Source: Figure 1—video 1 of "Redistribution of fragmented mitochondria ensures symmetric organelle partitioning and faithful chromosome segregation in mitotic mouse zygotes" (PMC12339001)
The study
The authors film living mouse zygotes (fertilised one-cell embryos) through their first cleavage division and, in other experiments, deplete proteins linked to mitochondrial fission or transport to test what these do in the early embryo.

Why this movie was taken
It is part of the basic description of zygotes with no protein depleted. Zygotes (BDF1 mice) were injected with mRNAs for mt-GFP (green, mitochondria) and histone H2B-mCherry (red, chromosomes/DNA). Left panel: mt-GFP alone. Right panel: H2B-mCherry over a grey image that appears to be transmitted light. Spinning-disk confocal; the caption gives a Z-projection of eight sections 5 µm apart, one time point every 20 min. The printed clock is hours_minutes relative to the onset of nuclear envelope breakdown (time zero) and runs from −03_00 to 06_00. The file may repeat frames. No scale bar is visible in the frames shown.

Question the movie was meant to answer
Where are the mitochondria relative to the chromosomes over the course of the first division, does their distribution change, and how are they shared between the daughter cells?

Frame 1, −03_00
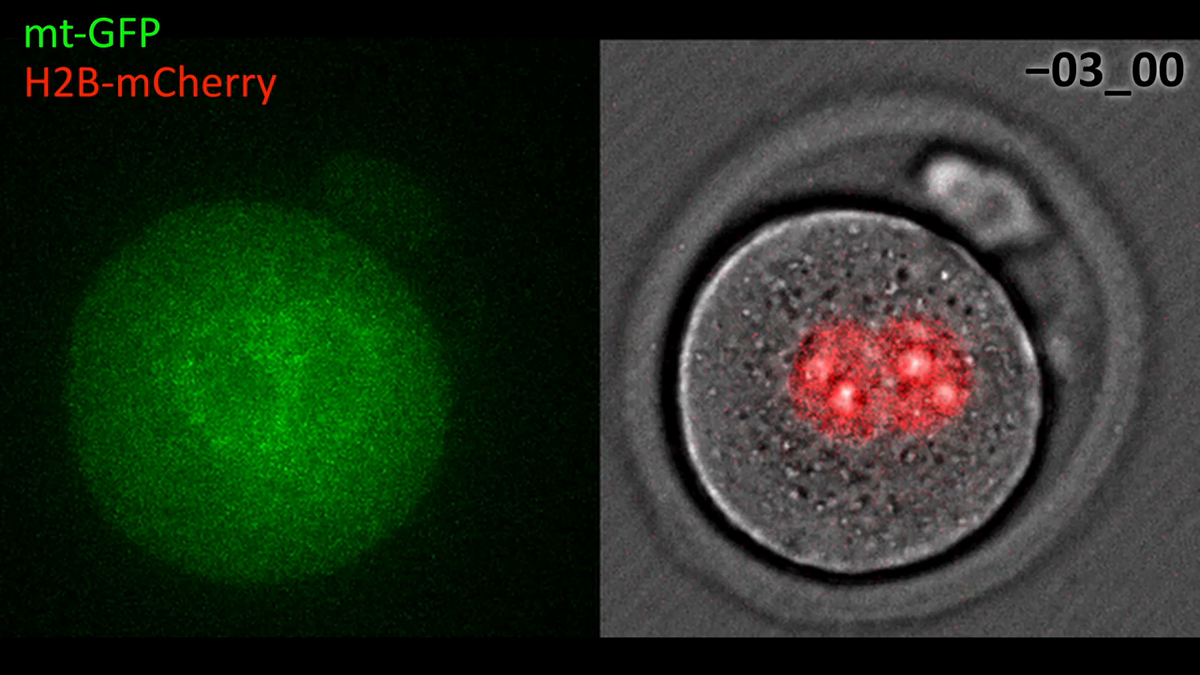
A fertilised mouse egg, enclosed by its zona pellucida with a polar body beside it, is preparing for its first division. It carries the maternal and paternal genomes in two separate pronuclei, which mouse zygotes bring to the cell centre with actin and then with microtubules and dynein (PMC7864974). After nuclear envelope breakdown, a spindle assembled without centrioles brings the two chromosome sets together for segregation. The mitochondria are inherited almost entirely from the egg, and mtDNA copy number stays about constant from the mouse egg to the eight-cell stage (PMC10970549), so each daughter depends on the share it receives. The movie asks where that stock sits relative to the chromosomes and how cytokinesis divides it.

Three hours before breakdown, the zygote is still in interphase, probably G2. Its pronuclei lie side by side near the centre, filled with decondensed chromatin labelled by H2B-mCherry. Two bright bodies stand out in each; they are bright in transmitted light itself, so they are probably refractile nucleolar precursor bodies rather than H2B-rich foci. Mitochondria occupy the whole cytoplasm but are already concentrated around the pronuclei, where mt-GFP is about 1.7 times the level in the outer cytoplasm, and densest at the junction, perhaps held there by microtubule-based transport. The pronuclear interiors look only partly dark, since the projection adds mitochondria above and below them.

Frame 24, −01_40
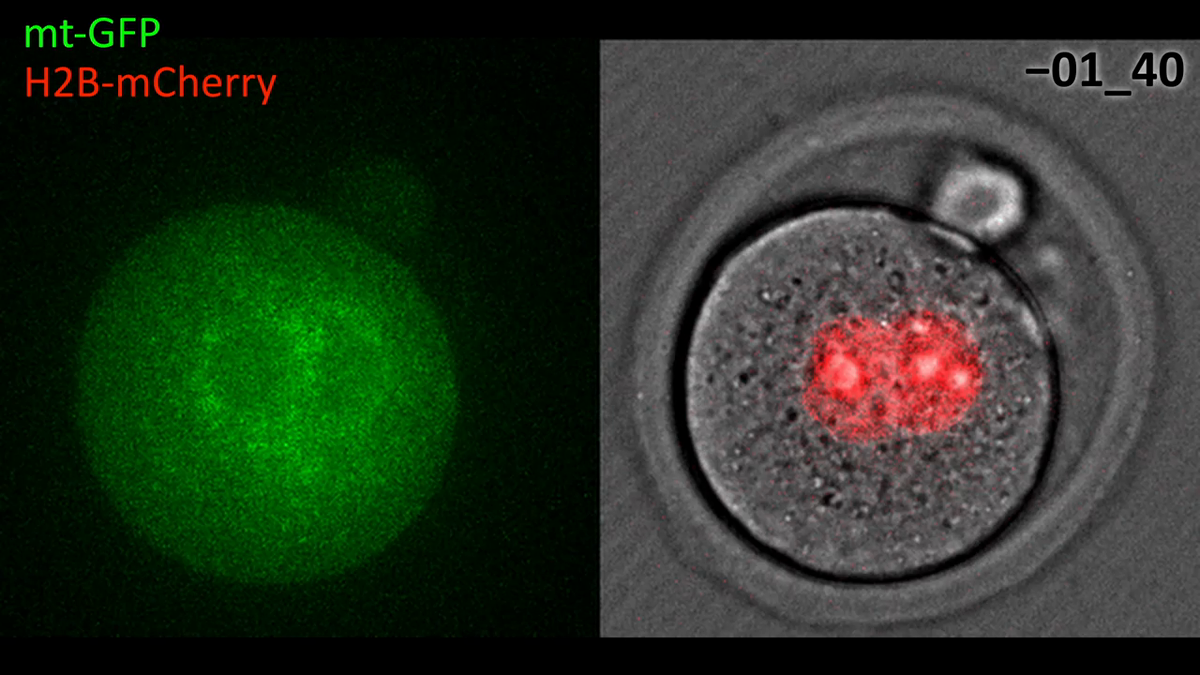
The zygote is still in interphase, with its pronuclei pressed together but separate and H2B-mCherry still diffuse, so condensation is not yet obvious. The clearest change is inside one pronucleus: two bright bodies draw together by about −02_20 and by −02_00 are replaced by one larger body with a brighter rim. They probably fused, as nucleolar precursor bodies, which behave like liquid droplets, are known to do in mouse zygotes (PMC6101414). Overlap in depth could mimic this, but the larger size and persistence favour fusion. The rim probably includes heterochromatin, which in one-cell embryos forms a ring around these bodies (PMC8321678), though refraction can also brighten it. The other pronucleus still holds two separate bodies.

Mitochondria hardly redistribute over these 80 minutes. mt-GFP beside the pronuclei stays near 1.7 times the outer cytoplasm, and the dense zone at their junction neither gains nor loses. The perinuclear enrichment is therefore a standing arrangement at this stage rather than one being built, perhaps maintained by transport on microtubules, and much of the stock is already beside both genomes before the envelopes break down.

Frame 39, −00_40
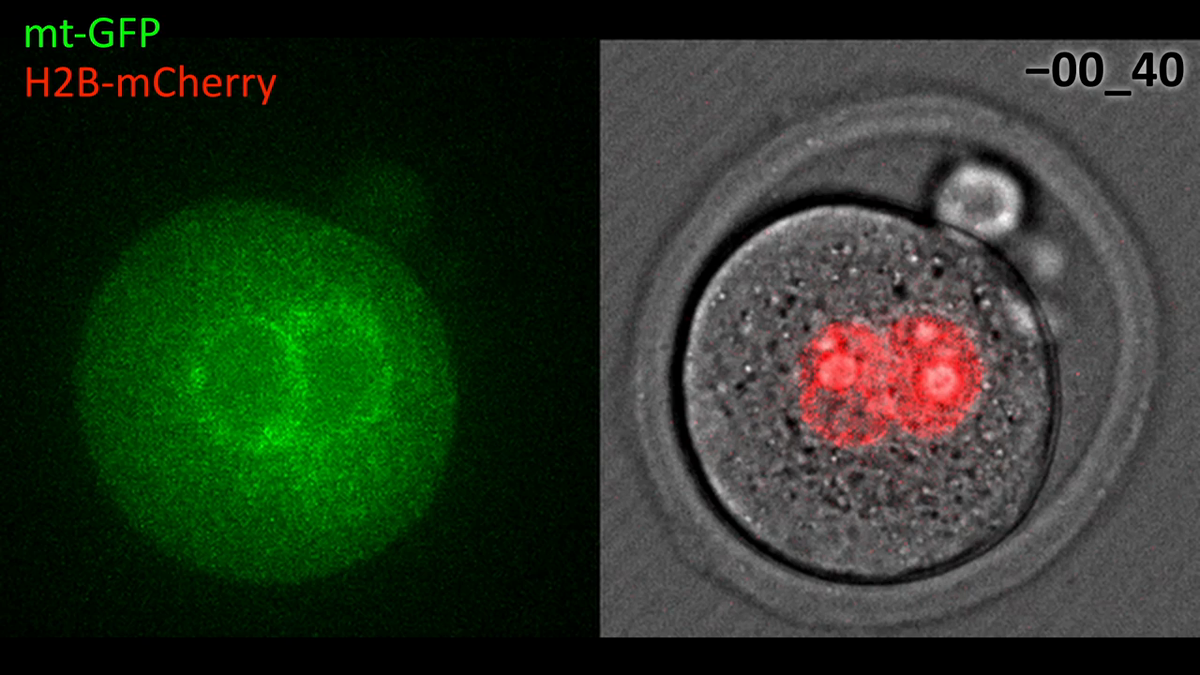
The zygote is probably entering prophase with its pronuclei still intact. H2B-mCherry remains confined to two abutting territories, but from −01_00 the chromatin of one pronucleus opens a darker gap, which is clearer at −00_40. This probably marks the start of condensation under rising Cdk1 activity, though no separate chromosomes can be made out. Earlier, between −01_40 and −01_20, two bright bodies in the other pronucleus gave way to one larger, ringed body that persists, which fits coalescence of nucleolar precursor bodies.

Mitochondria now outline each pronucleus more crisply. The brightest parts of the rim rise gradually from about 1.7 to 1.8 times the cell mean between −01_40 and −00_40, while the pronuclear interiors dim slightly; the junction and the outer cytoplasm keep their relative levels. Because whole-cell reporter brightness cancels in such ratios, accumulation alone does not explain the sharpening. It is a small local tightening of an enrichment already present, perhaps by dynein on microtubules or by mitochondria settling against the envelope, though a slight focus shift could contribute. A large influx from the outer cytoplasm is not seen, and many mitochondria still fill it.

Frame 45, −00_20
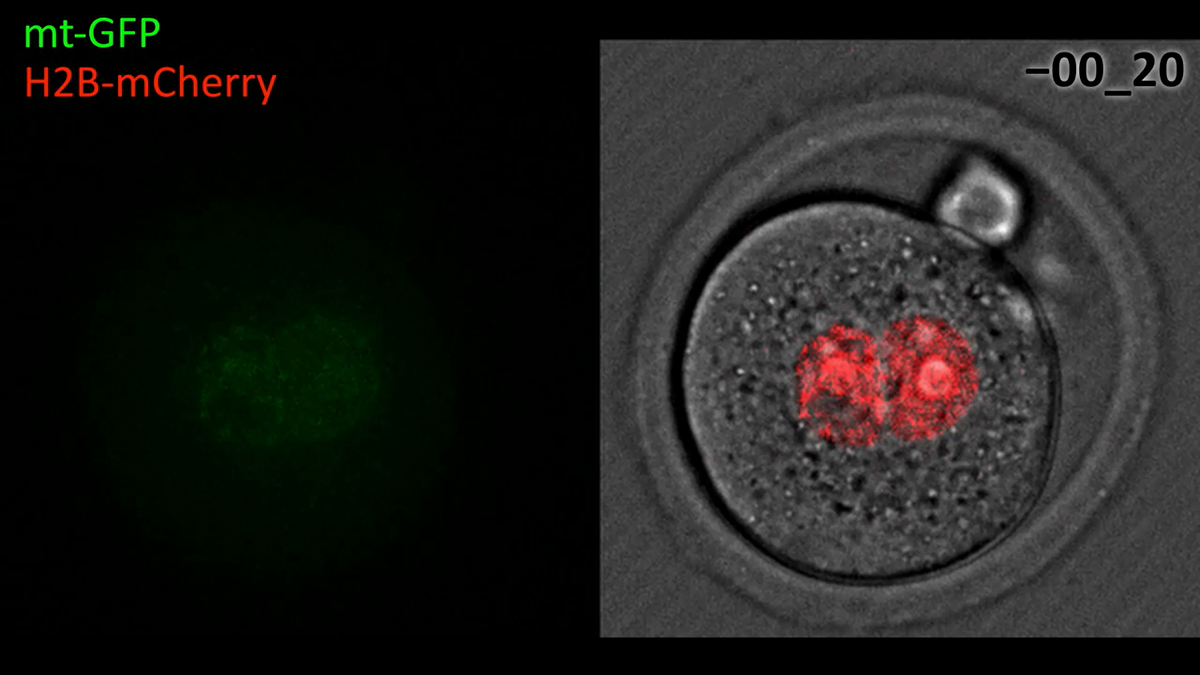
The zygote is moving further into prophase with its two genomes still in separate pronuclei. H2B-mCherry has become coarser and more clumped, and the dark gap in one pronucleus has widened, as expected if chromatin is condensing and pulling away from parts of the nuclear interior. In that same pronucleus the ringed nucleolar precursor body has lost its sharp outline, while its counterpart in the other pronucleus persists. It may be starting to disassemble, as these bodies do around mitotic entry under Cdk1, or may simply have moved in depth. Both territories keep their rounded borders, so the envelopes are probably still intact.

The mitochondria cannot be placed at this time point. A near-total loss of mt-GFP within 20 minutes is implausible for a matrix protein in a cell whose cytoplasm looks unchanged, and the faint remainder fills the pronuclei and repeats the chromatin gap, suggesting a failed exposure with H2B-mCherry bleed-through. It therefore says nothing about whether the perinuclear shell persists.

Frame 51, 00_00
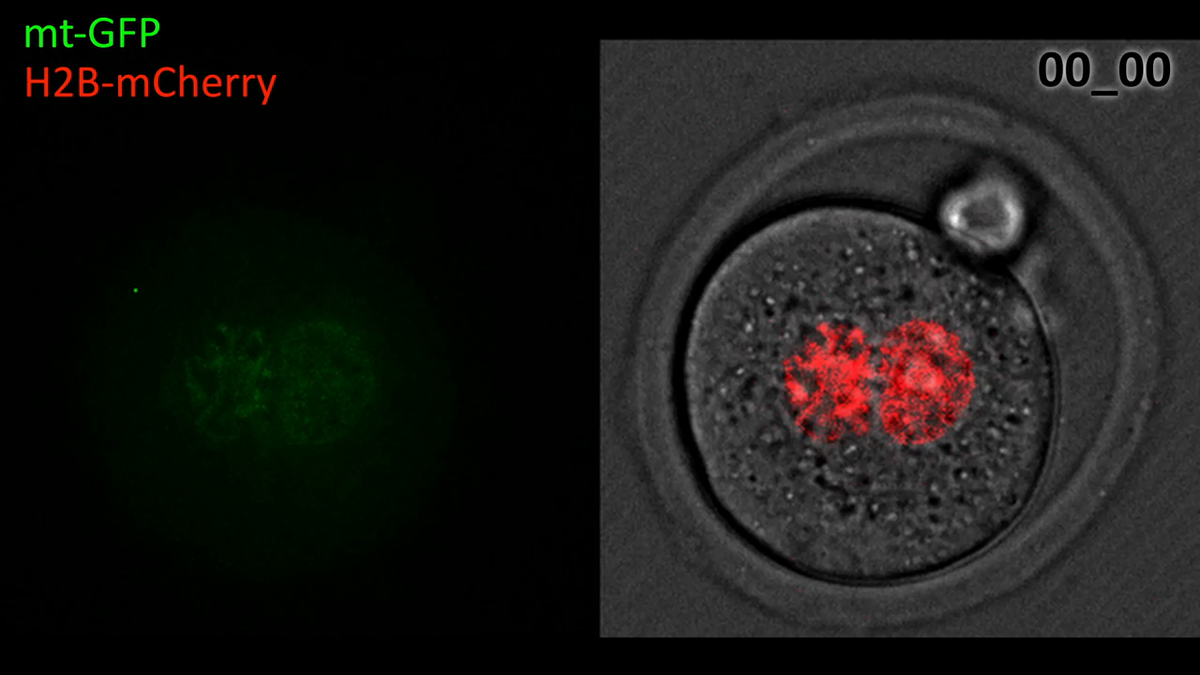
The zygote is crossing from prophase into prometaphase, with its two genomes out of step. One pronucleus has resolved its chromatin into thick H2B-mCherry threads, its border has become jagged, and its nucleolar precursor body can no longer be made out. This fits advanced condensation and an envelope starting to fail as Cdk1 phosphorylates lamins and nuclear pore proteins, though the envelope itself is unlabelled. The other pronucleus is still round and finer-grained, but its ringed body has lost its crisp outline, so it is probably following the same path slightly later. Parental origin cannot be assigned. The chromosome sets remain side by side and unmixed; other work shows that each first organises its own microtubules in mouse zygotes.

Mitochondria still cannot be placed. The faint mt-GFP-channel signal now repeats the chromosome threads, strengthening the bleed-through explanation, so the fate of the perinuclear shell at envelope breakdown remains unknown here.

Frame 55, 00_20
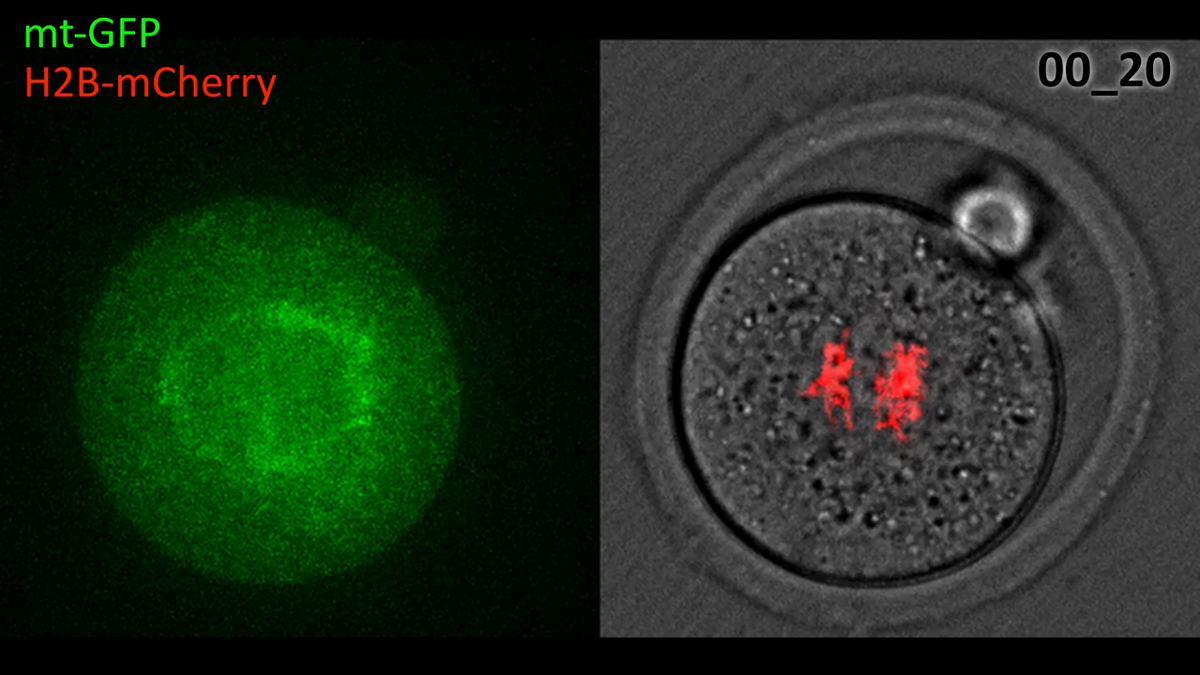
The zygote is now in prometaphase, and the lagging genome has caught up. Both H2B-mCherry sets have drawn in from the former pronuclear borders into compact, ragged clusters, so both envelopes have almost certainly broken down. The clusters lie side by side but unmixed. These are probably the two parental genomes rather than separating sister chromatids, since no joint metaphase plate has been seen. The gap fits the known dual-spindle stage, though microtubules are unlabelled here.

With mt-GFP readable again, the perinuclear mitochondria prove to have outlasted the envelopes. They form an uneven shell near the former outer pronuclear boundary, enclosing both clusters, while the divide between the pronuclei is much less distinct. The chromosomes have moved inward without bringing most of this shell with them, so it is not simply attached to chromatin. Spindle microtubules and surrounding ER may keep it outside. Many mitochondria remain in the outer cytoplasm, and the return of signal supports failed exposures earlier.

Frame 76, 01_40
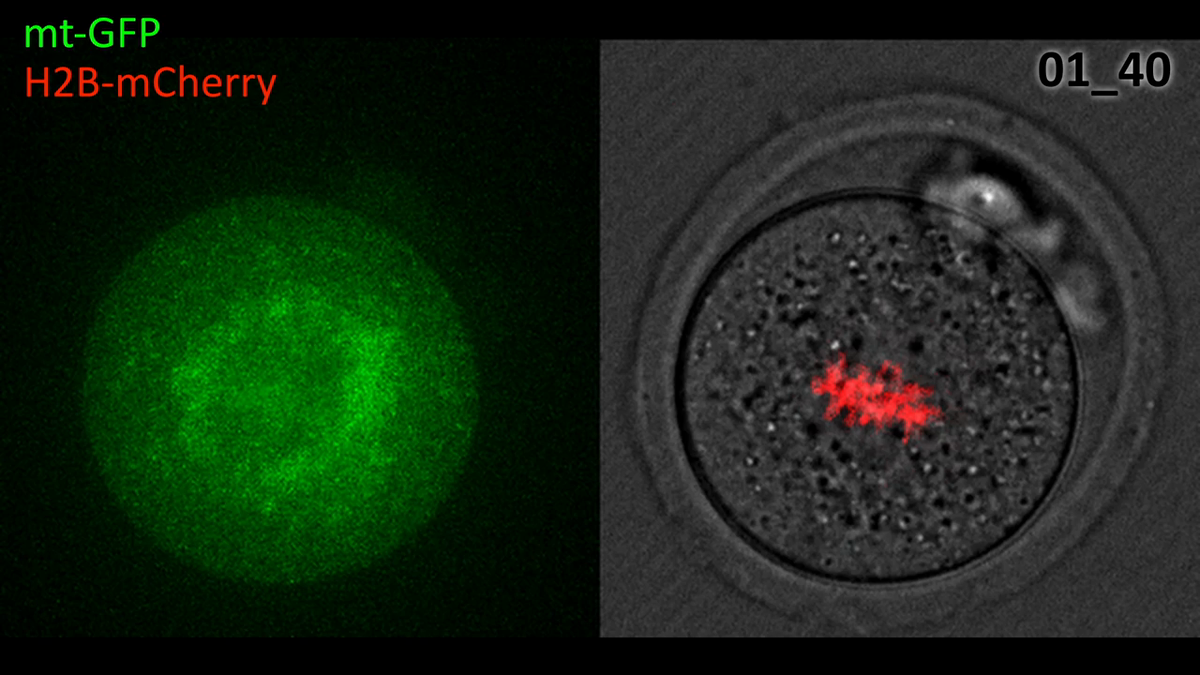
The zygote has united its two genomes on a shared metaphase plate and is now holding there before anaphase. The H2B-mCherry clusters met by 00_40 and formed one elongated band by 01_00. Their convergence confirms that the earlier pair were parental sets rather than separated sister chromatids. From 01_00 the band narrows only slightly, with arms projecting from its edges, and no sisters part. Kinetochores are probably completing bipolar attachment while the spindle checkpoint restrains APC/C. With one label for both genomes, mixing within the plate cannot be judged.

The mitochondria stay in a shell around the chromosomes, and the shell is lopsided. Beyond one end of the plate mt-GFP reaches about 1.8 times the cell mean and spreads outward into a broader patch, a position held since before the plate formed. Beyond the other end it is about 1.5, no stronger than on the sides facing the spindle poles, so there is no general preference for the spindle equator. The dimmer interior and a granule-poor zone beside the plate fit an unlabelled spindle excluding organelles. Persistence of the shell through this chromosome rearrangement suggests that spindle-associated microtubules, ER or actin hold it, though none is visible.

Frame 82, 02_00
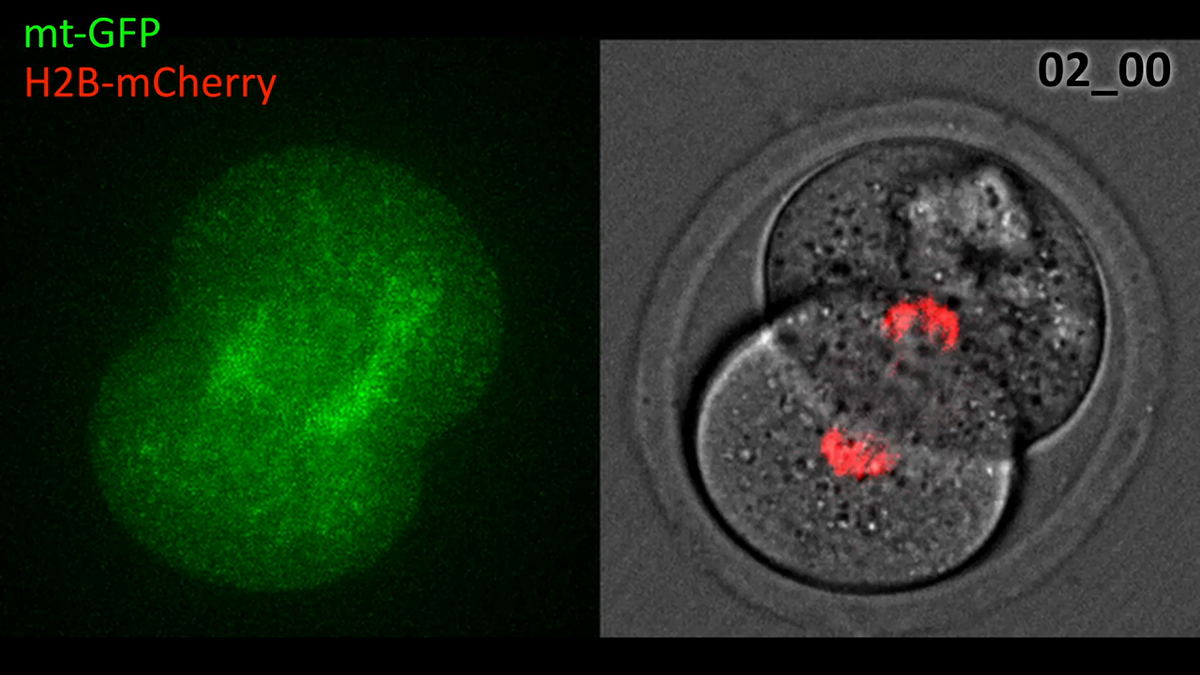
The zygote has passed through anaphase and is well into cytokinesis, all within one 20-minute interval. The metaphase plate has split into two H2B-mCherry sets, one cupped toward the midzone, so the checkpoint has evidently released APC/C and separase has freed the sisters. The cell is deeply cleaved between them, presumably by an actomyosin ring positioned by the anaphase spindle. The daughters overlap in depth, so complete closure cannot be judged. A faint H2B speck between the sets, closer to the cupped one, may be lagging chromatin, a known fault of zygotic division, but one time point is not enough to be convincing.

The mitochondrial shell has become two dense bands flanking the midzone, roughly parallel to the division axis, at about 1.8 and 2.1 times the cell mean against 1.5 between them. The stronger band lies on the side where the metaphase shell was already thickest, so the lopsided shell has probably been kept outside the spindle and squeezed inward by the furrow. Both bands straddle the midzone, so each daughter can receive a share, but the stronger one reaches farther into one daughter. Depth overlap prevents measuring the shares here.

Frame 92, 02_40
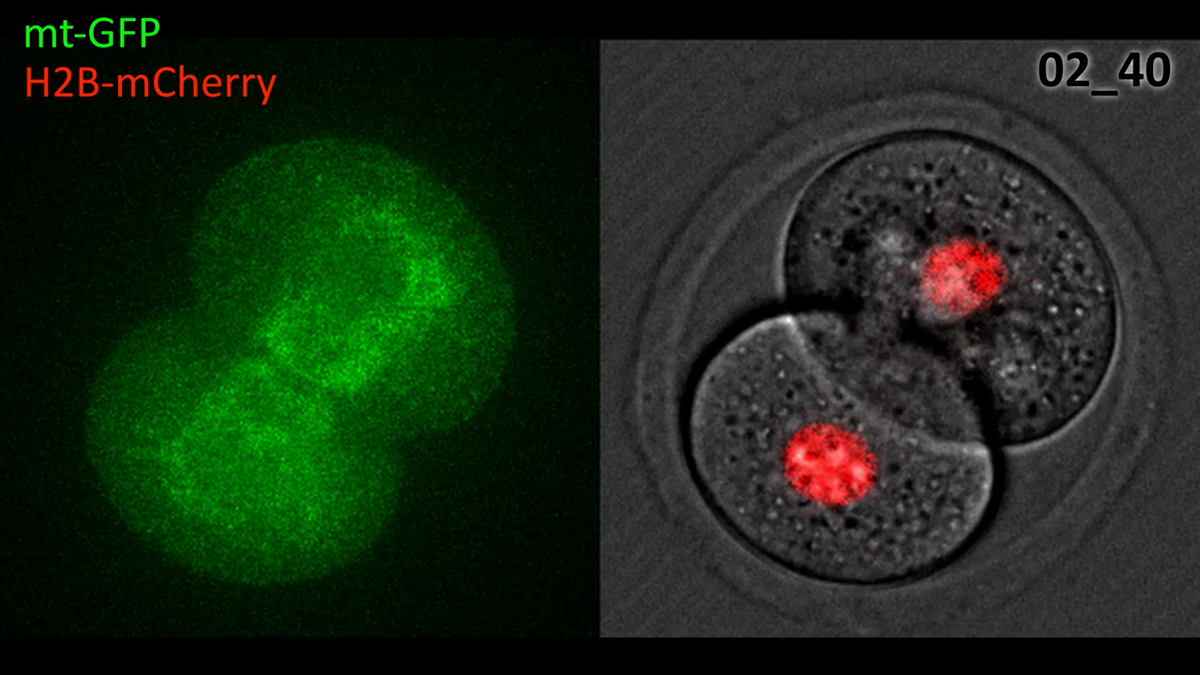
The embryo has finished telophase and is now essentially two cells, each rebuilding a single nucleus. At 02_20 the H2B-mCherry sets are still compact bars, though thicker. By 02_40 both have swelled into rounded bodies with brighter foci, and both lie farther from the cleavage plane. This fits falling Cdk1 activity, chromatin decondensation and envelope reassembly with nuclear import, although the envelope is unlabelled. The earlier H2B speck is no longer visible, so lagging chromatin is not confirmed; it could have joined a nucleus.

The mitochondrial bands have been partitioned: a thin gap in mt-GFP now separates the daughters, so the furrow has closed at least nearly completely, though a midbody bridge could remain. Both daughters inherit mitochondria enriched from the division plane to around the new nucleus, with a dimmer centre at the nucleus. One daughter's clusters are brighter and its sibling's more diffuse, but depth and overlap prevent calling this unequal inheritance. Proximity to the midzone at cleavage probably gave both daughters a share, with new microtubules perhaps helping gather mitochondria around the nuclei.

